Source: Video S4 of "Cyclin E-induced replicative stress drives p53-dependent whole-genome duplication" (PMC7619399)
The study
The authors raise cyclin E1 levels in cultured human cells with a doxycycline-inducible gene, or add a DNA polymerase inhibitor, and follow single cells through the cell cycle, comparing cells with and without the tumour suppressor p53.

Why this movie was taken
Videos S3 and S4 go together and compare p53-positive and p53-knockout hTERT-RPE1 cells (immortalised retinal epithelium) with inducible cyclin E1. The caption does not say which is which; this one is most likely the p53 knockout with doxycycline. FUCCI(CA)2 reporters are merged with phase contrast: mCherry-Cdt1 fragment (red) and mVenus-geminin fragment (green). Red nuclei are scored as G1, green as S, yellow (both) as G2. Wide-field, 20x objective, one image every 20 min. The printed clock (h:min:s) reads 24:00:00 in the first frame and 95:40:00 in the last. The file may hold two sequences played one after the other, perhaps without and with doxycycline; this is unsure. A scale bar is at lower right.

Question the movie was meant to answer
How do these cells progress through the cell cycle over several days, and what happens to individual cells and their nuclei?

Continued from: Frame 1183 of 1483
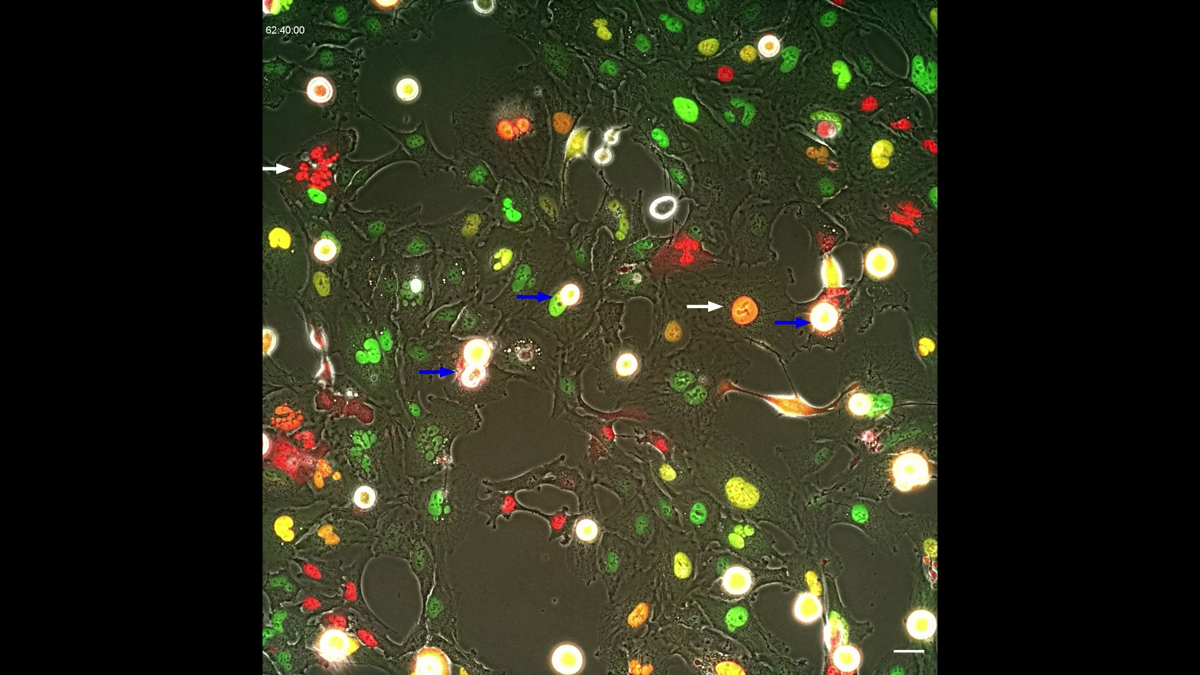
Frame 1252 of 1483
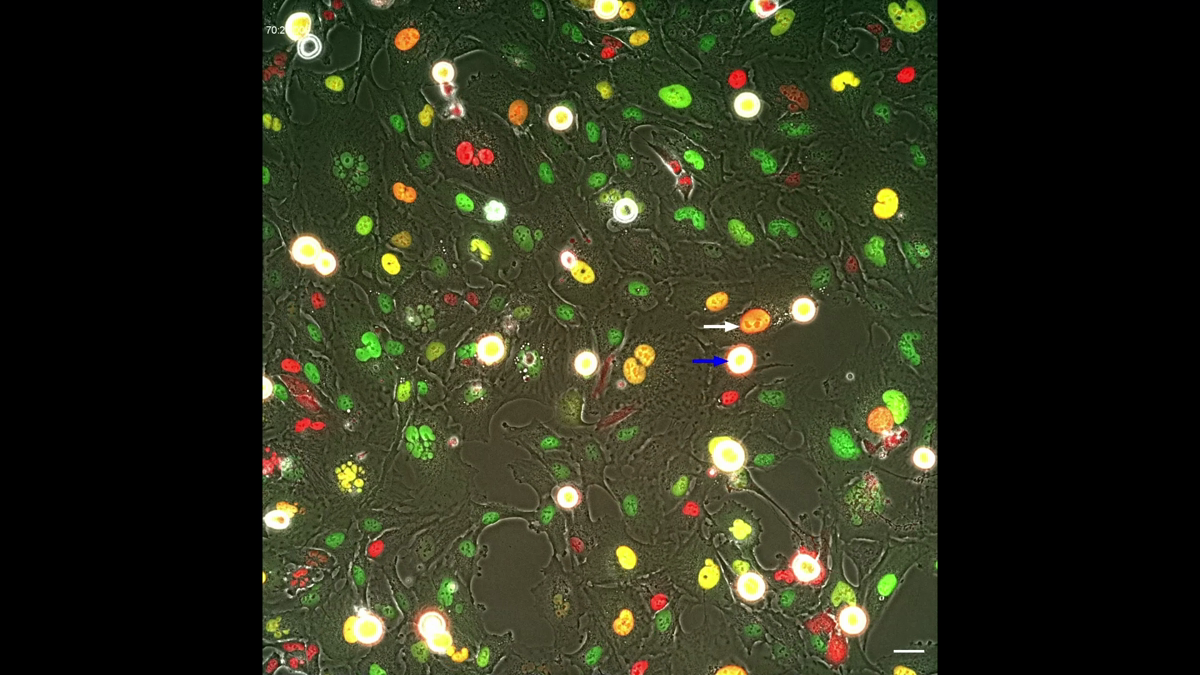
Failed mitosis keeps feeding into new DNA replication, so induced cells probably add genome copies without dividing. The left-margin cell that left mitosis as many Cdt1-positive bodies loses most Cdt1 between 65:20 and 66:40 and holds weak geminin in the same cluster by 67:40. The big rounded cell at the right, round since about 49 h, loses geminin by 65:40, flattens by 66:00, breaks up into Cdt1-positive bodies, then shows faint geminin by 70:20, a G1 of only about 4–5 h. High cyclin E1–CDK2 without p21 probably drives this re-entry. A large flat G2 cell rounds within about 3 h and remains round. One arrowed cell is still round, while another shrinks and blebs, probably dying.

A different cell now fits bypass. The flat upper-field cell with a lobed nucleus has not rounded since 24 h, yet its geminin signal falls from about 0.4 of its Cdt1 signal at 62:40 to under 0.1 by 70:20, while Cdt1 stays steady. Slow APC/C-Cdh1 activation in G2 could do this, though lower geminin synthesis is possible. The arrowed candidate is weaker: its nucleus keeps both reporters, although Cdt1 briefly floods its cytoplasm near 69 h, possibly through nuclear-envelope rupture and repair.

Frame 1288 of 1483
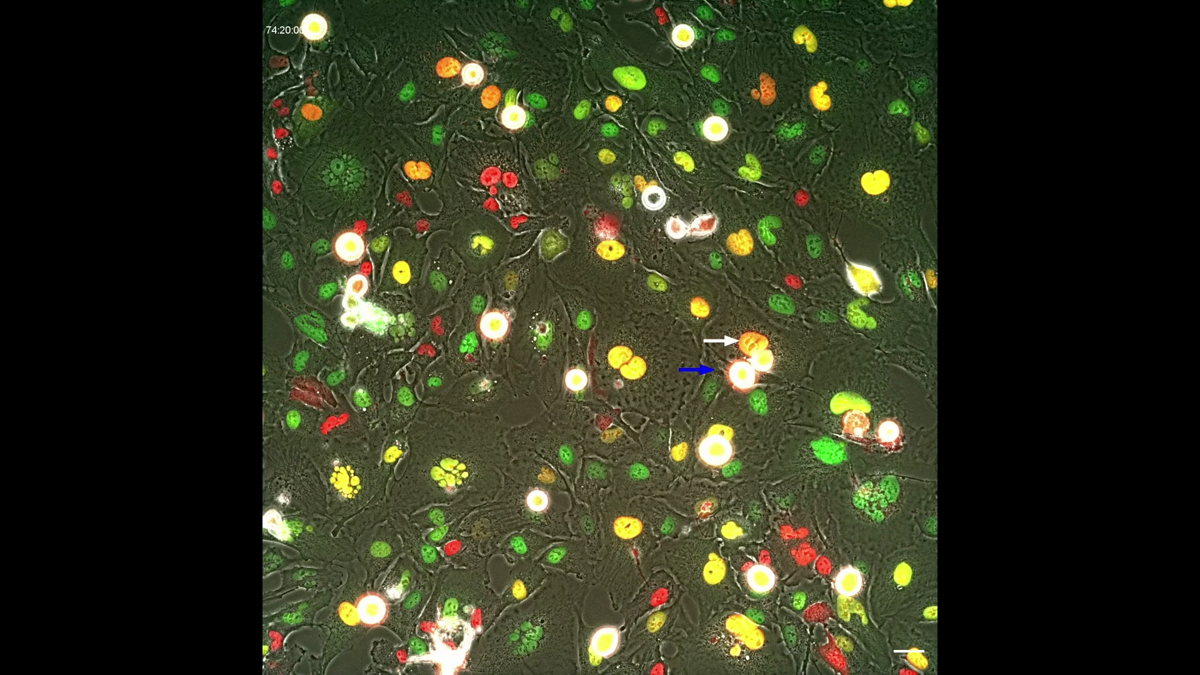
Induced cells are following two mitotic courses. Several smaller double-positive cells lose nuclear confinement of their reporters, as expected at nuclear-envelope breakdown, and within about 40 min become rounded pairs; APC/C activation then leaves Cdt1-positive G1 daughters. A large G2 cell near the lower edge releases its Cdt1 signal at 71:40 and rounds up, but has not divided by 74:20. Many others, including one arrowed cell, stay round throughout. Extra chromosomes, extra centrosomes or under-replicated DNA probably keep the spindle checkpoint active in the stalled group, so successful division may depend on how normal a cell's genome still is.

Failed exits keep cycling. The right-hand multilobed cell now shows clear geminin, supporting the S-phase entry suspected earlier. The formerly two-lobed cell at the left, many-bodied since its failed mitosis, regains Cdt1 while keeping geminin, so it has probably finished replication and reached G2.

A rounded cell at the left edge of the sheet blebs, probably dying. The arrowed candidate keeps both reporters, while the flat upper-field cell with the lobed nucleus stays Cdt1-only and unrounded, as a G1-like state after bypass would look.

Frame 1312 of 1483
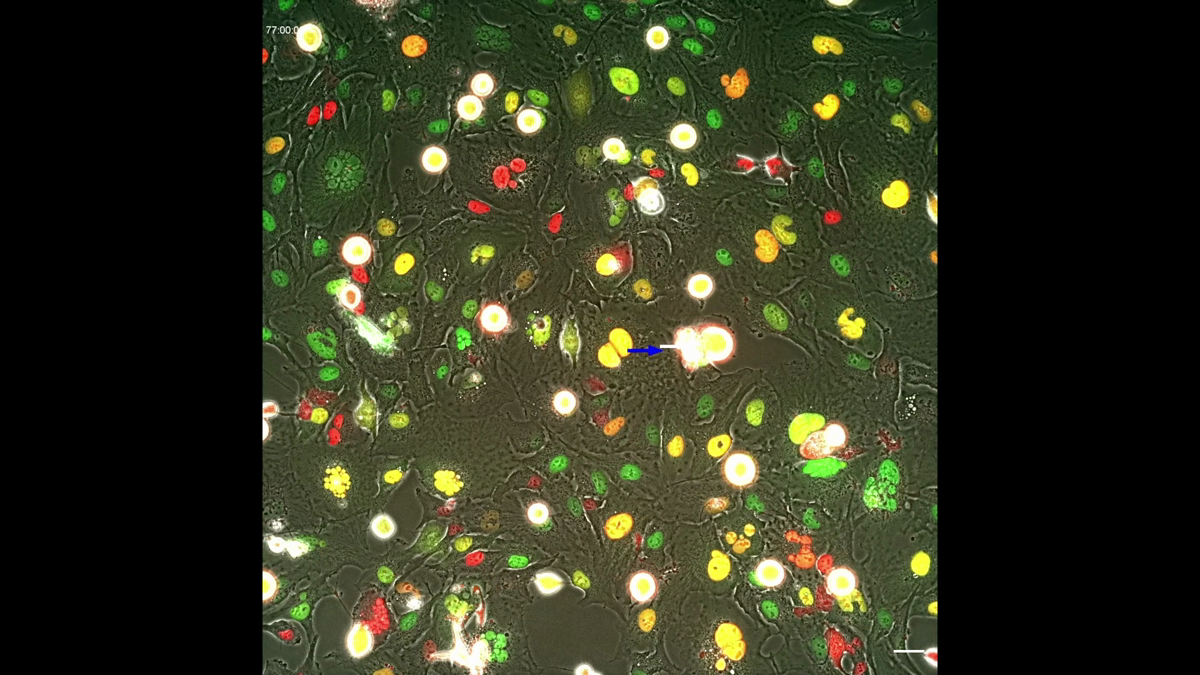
The bypass candidate, the white-arrowed cell, has most likely entered mitosis. It held both reporters in an intact nucleus from 62:40 to 74:40. By 75:20 both had spread through a contracting cell, and by 76:00 it was round. Its earlier Cdt1 flood near 69 h recovered, but this release leads straight to rounding, as expected when CDK1 finally triggers nuclear-envelope breakdown. I should therefore no longer call it a bypass candidate: it was in a long, reversible G2 delay.

Other G2 cells follow the same path within about 40 min, including a two-lobed one at the upper left, so extra or misshapen nuclei do not prevent mitotic entry. Exit separates them: a smaller cell at the right splits into Cdt1-positive daughters, while many large cells stay round with geminin, consistent with continued checkpoint arrest.

Beside the white-arrowed cell, the long-rounded, blue-arrowed cell becomes part of an irregular, blebbing mass by 76:40, probably dying after prolonged arrest, though its contact with a neighbour obscures which cell is blebbing.

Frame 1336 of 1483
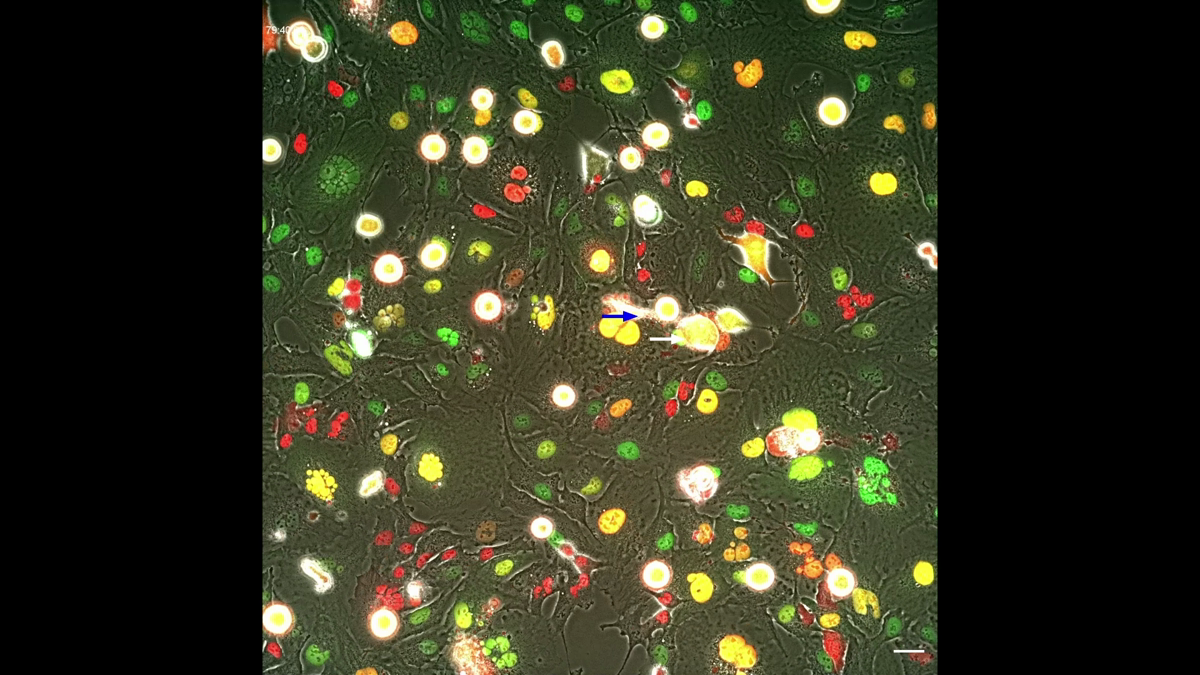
Induced cells are now showing that G2 exit has several outcomes, and that speed through mitosis does not guarantee a clean division. A small double-positive cell beside a ring-shaped G2 nucleus rounds by 78:00, splits by 78:20 and leaves Cdt1-positive daughters, so APC/C activates promptly there. A cell at the right with a curled nucleus also rounds and starts leaving mitosis within about 40 min, but flattens into a cluster of small Cdt1-positive bodies. It probably divided multipolarly or missegregated, so failure does not require the long arrest I emphasised earlier.

A larger rounded cell below centre loses geminin relative to Cdt1 by 79:20, then becomes irregular without dividing, as in slippage or early death. The blue-arrowed cell is now clearly the one fragmenting, probably apoptosis after arrest. The white-arrowed cell loses its rounded phase halo by about 79:20 but retains both reporters, so flattening has outpaced geminin destruction; exit or loss of integrity remains unresolved.

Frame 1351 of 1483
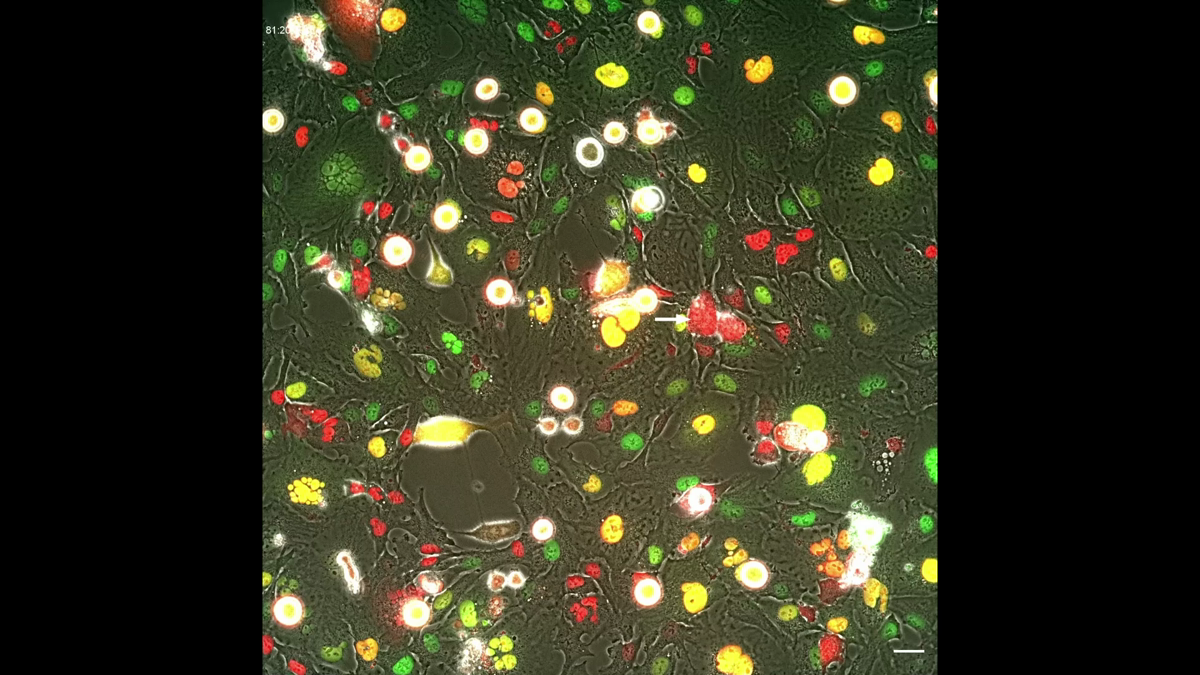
The white-arrowed cell completes its delayed division, resolving the exit I left open. It keeps both reporters until about 80:20, splits into two large halves by 80:40, and both hold almost only Cdt1 by 81:00. Its earlier flattening was therefore not exit: between 5 and 6 h after nuclear breakdown, the spindle checkpoint probably gave way or was satisfied, and APC/C cleared geminin within about 20–40 min. Each half has a broad, granular Cdt1 mass, so chromosomes were probably missegregated into fragmented nuclei.

A smaller G2 cell to its lower right takes the faster route, releasing its reporters at 80:20, rounding by 80:40 and leaving two Cdt1-positive daughters by 81:20.

Earlier failed divisions have diverging fates. The formerly two-lobed cell, left of centre, spreads its reporters at 81:00 and contracts. It is entering a second mitosis about 24 h after leaving the first undivided, so failed division plus another S phase does not bar G2 exit here. A multilobed, geminin-only cell at the lower right contracts by 80:00 and later blebs, probably dying in S phase.

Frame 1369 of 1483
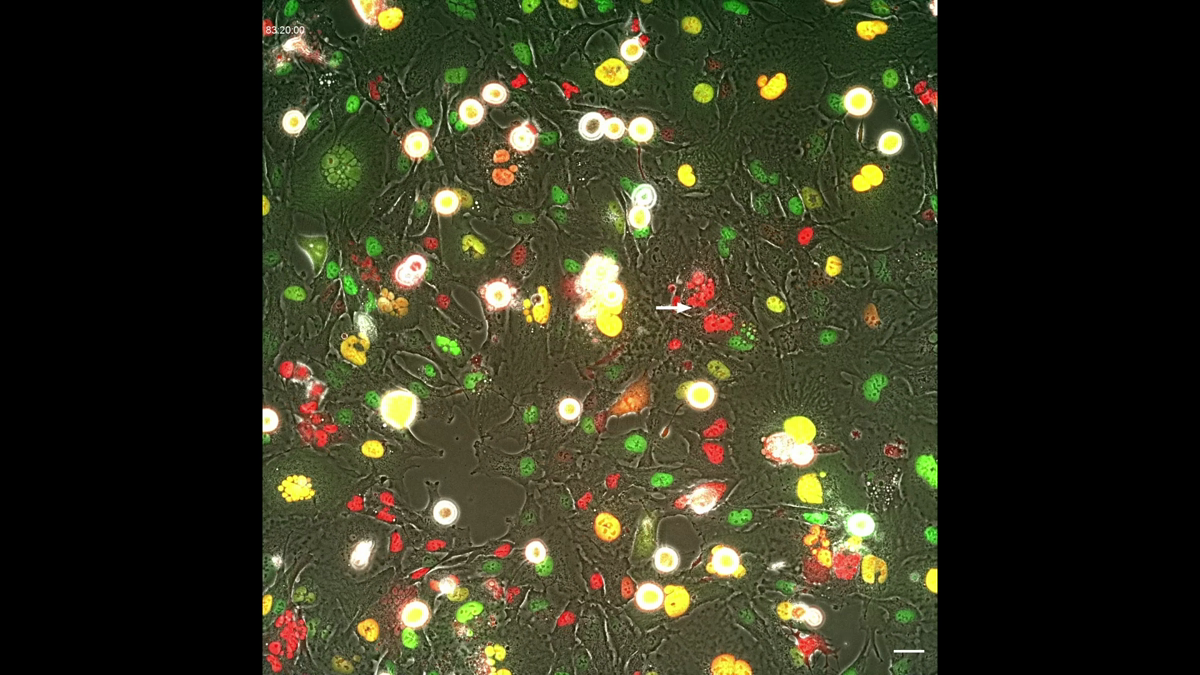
The white-arrowed cell is rebuilding G1 nuclei after its delayed division, and they are badly fragmented. Its two broad, granular Cdt1 masses resolve by 83:20 into two flattened clusters of small bodies without detectable geminin. Nuclear envelopes have probably re-formed around scattered chromosome groups and re-imported the reporter, supporting the missegregation I suspected. Whether two separate cells persist is unclear.

Cell size again tracks the pace of mitosis. A small spindle-shaped cell on the left, its reporters already dispersed at 81:20, is round by 81:40, splits by 82:00 and leaves two Cdt1-positive daughters. The large multilobed cell that began contracting earlier takes about 2 h to round and keeps both reporters. The big G2 cell right of centre rounds by about 82:20 and has not divided.

Prolonged arrest also ends unevenly. A large rounded cell at the left loses geminin and begins to constrict from 83:00, so APC/C has probably activated. In the central cluster, a contracted double-positive cell turns irregular by 83:20; dying or abnormal exit both fit.

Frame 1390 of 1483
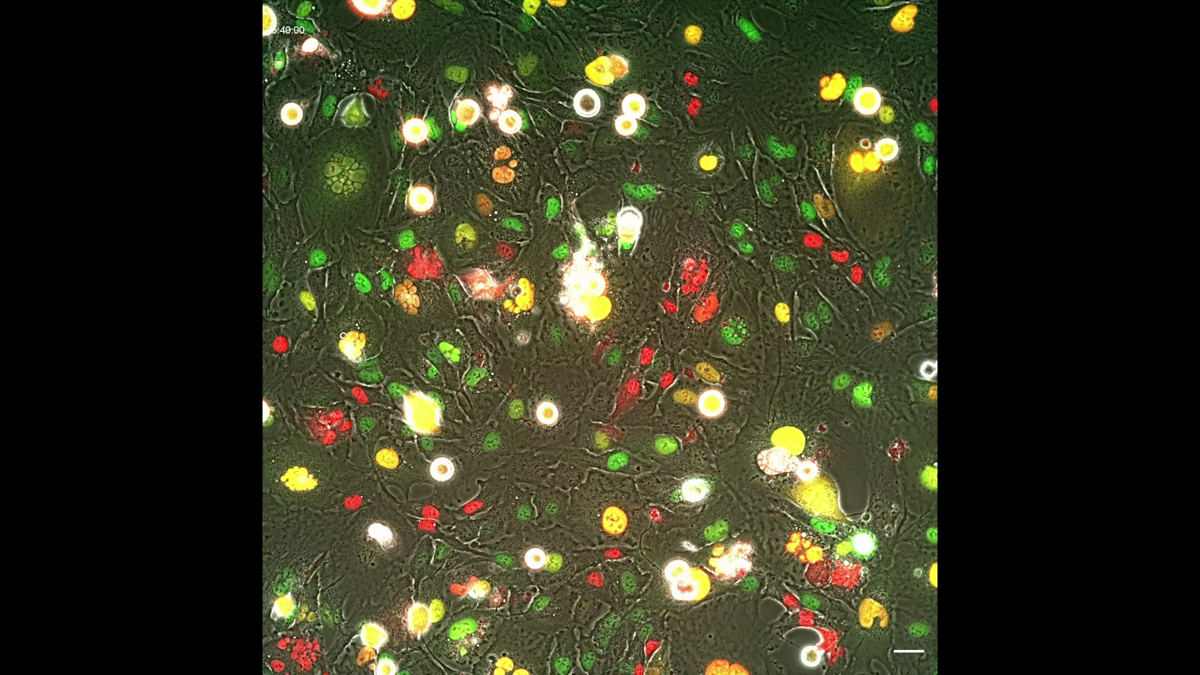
Induced cells again separate at mitotic exit: small cells finish division, while large ones reset to a G1-like state or die. The large left-hand cell that lost geminin and began constricting by 83:20 becomes rounder again by 83:40, then spreads by 85:40 into one granular, Cdt1-only mass. APC/C was probably active without completed cytokinesis, leaving the extra genome copies in one cell.

Three smaller double-positive cells go from dispersed reporters to Cdt1-positive daughters within roughly 1–2 h; the spindle-shaped one in the centre is round by 84:20 and split by 85:00.

More large G2 cells are also moving. One at the lower right releases both reporters at 85:20 and starts contracting, so it is probably entering mitosis. A two-lobed cell at the upper right floods its cytoplasm, yet its nuclei stay bright; nuclear-envelope rupture or early breakdown both fit.

The flat upper-field cell that lost geminin without rounding is regaining it, to about 0.6 of its Cdt1 signal, so APC/C-Cdh1 has probably been switched off again. Its Cdt1 stays high, so replication is not shown.

Two long-rounded cells bleb and fragment, probably dying. The white-arrowed cell's clusters remain Cdt1-positive, without detectable geminin.

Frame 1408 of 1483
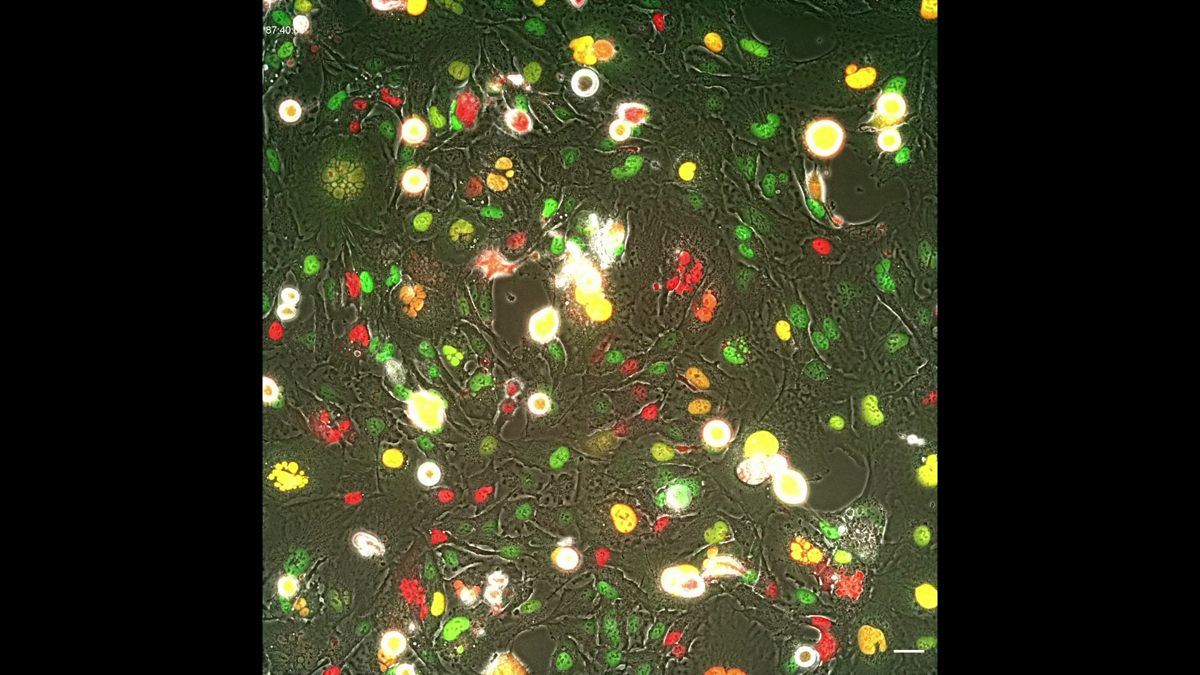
Large induced G2 cells are now entering mitosis in quick succession, settling two open cases. The upper-right two-lobed cell was in early nuclear-envelope breakdown: Cdt1 floods it at 86:00, it contracts into a crescent by 86:20 and is round by 87:00, probably as CDK1 drives cortical rounding and loosens adhesion. The lower-right cell also contracts, and a multilobed cell left of the central cluster follows from 86:40. Dispersal alone is not commitment, however: another lower-right multilobed cell leaks Cdt1 at 86:00 but regains confined lobes by 86:20, fitting rupture and repair.

Smaller cells finish faster. One at the left goes from dispersed reporters at 86:00 to separated daughters at 87:00, both losing geminin soon after. Meanwhile rounded cells at the upper and lower left lose geminin and spread as single Cdt1-positive masses, consistent with slippage. A rounded geminin-positive cell collapses into a granular remnant by 86:40, probably lysing. The white-arrowed cell's clusters remain G1-like nearly 7 h after exit.

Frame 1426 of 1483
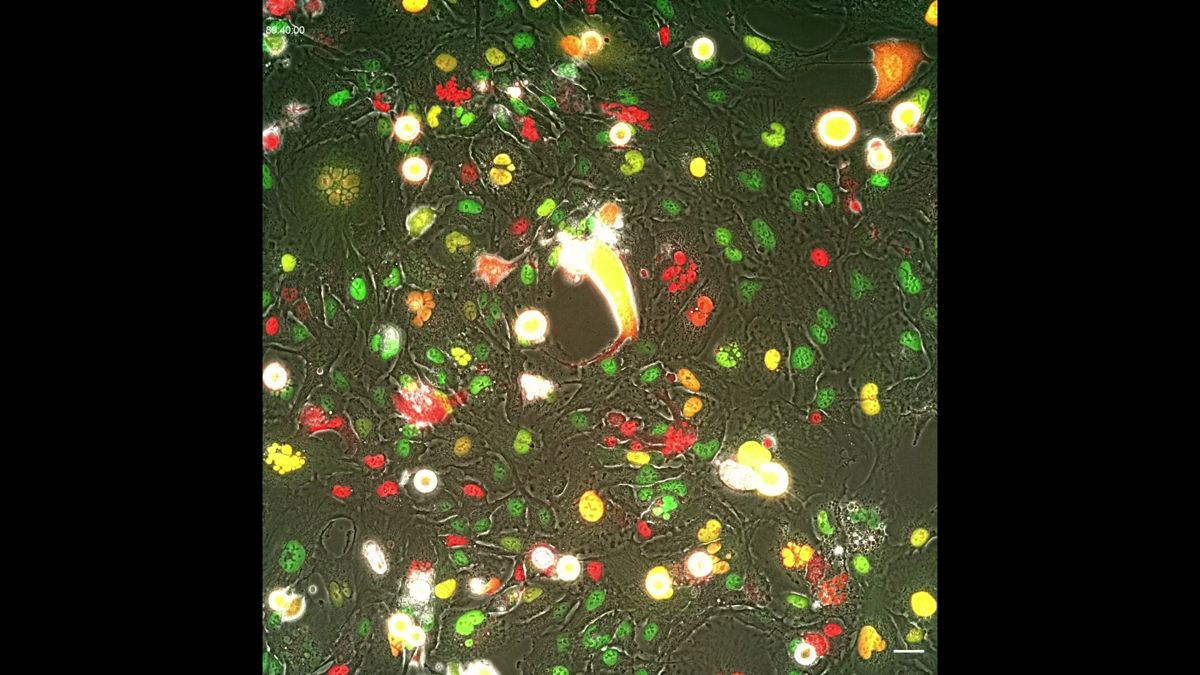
Mitotic entry is reaching even the largest induced G2 cells, although they finish far less reliably than small ones. A giant cell in the central cluster keeps both reporters confined to its nuclei until 88:40. By 89:00 Cdt1 signal floods its broad, flat body, and it then retracts into a crescent, most pronounced at 89:40, baring the substrate. CDK1 activation probably breaks down its nuclear envelope, then drives adhesion loss and cortical contraction. A multilobed cell at the upper right follows at 89:20.

Smaller cells are quicker: one at the lower left disperses its reporters at 88:00, splits by 88:40 and leaves Cdt1-positive daughters by 89:00. Another near the centre is round at 88:00 and split by 88:20.

The rounded cell right of centre loses geminin from 88:20 and spreads by 89:00 as one lobed Cdt1-positive mass, consistent with slippage. The formerly two-lobed cell on the left, about 8 h into its second mitosis, turns irregular at 89:20 and is spreading as a mostly Cdt1-positive mass at 89:40, so APC/C has probably activated without division once more. A small rounded cell near the centre blebs from 89:00, probably dying.

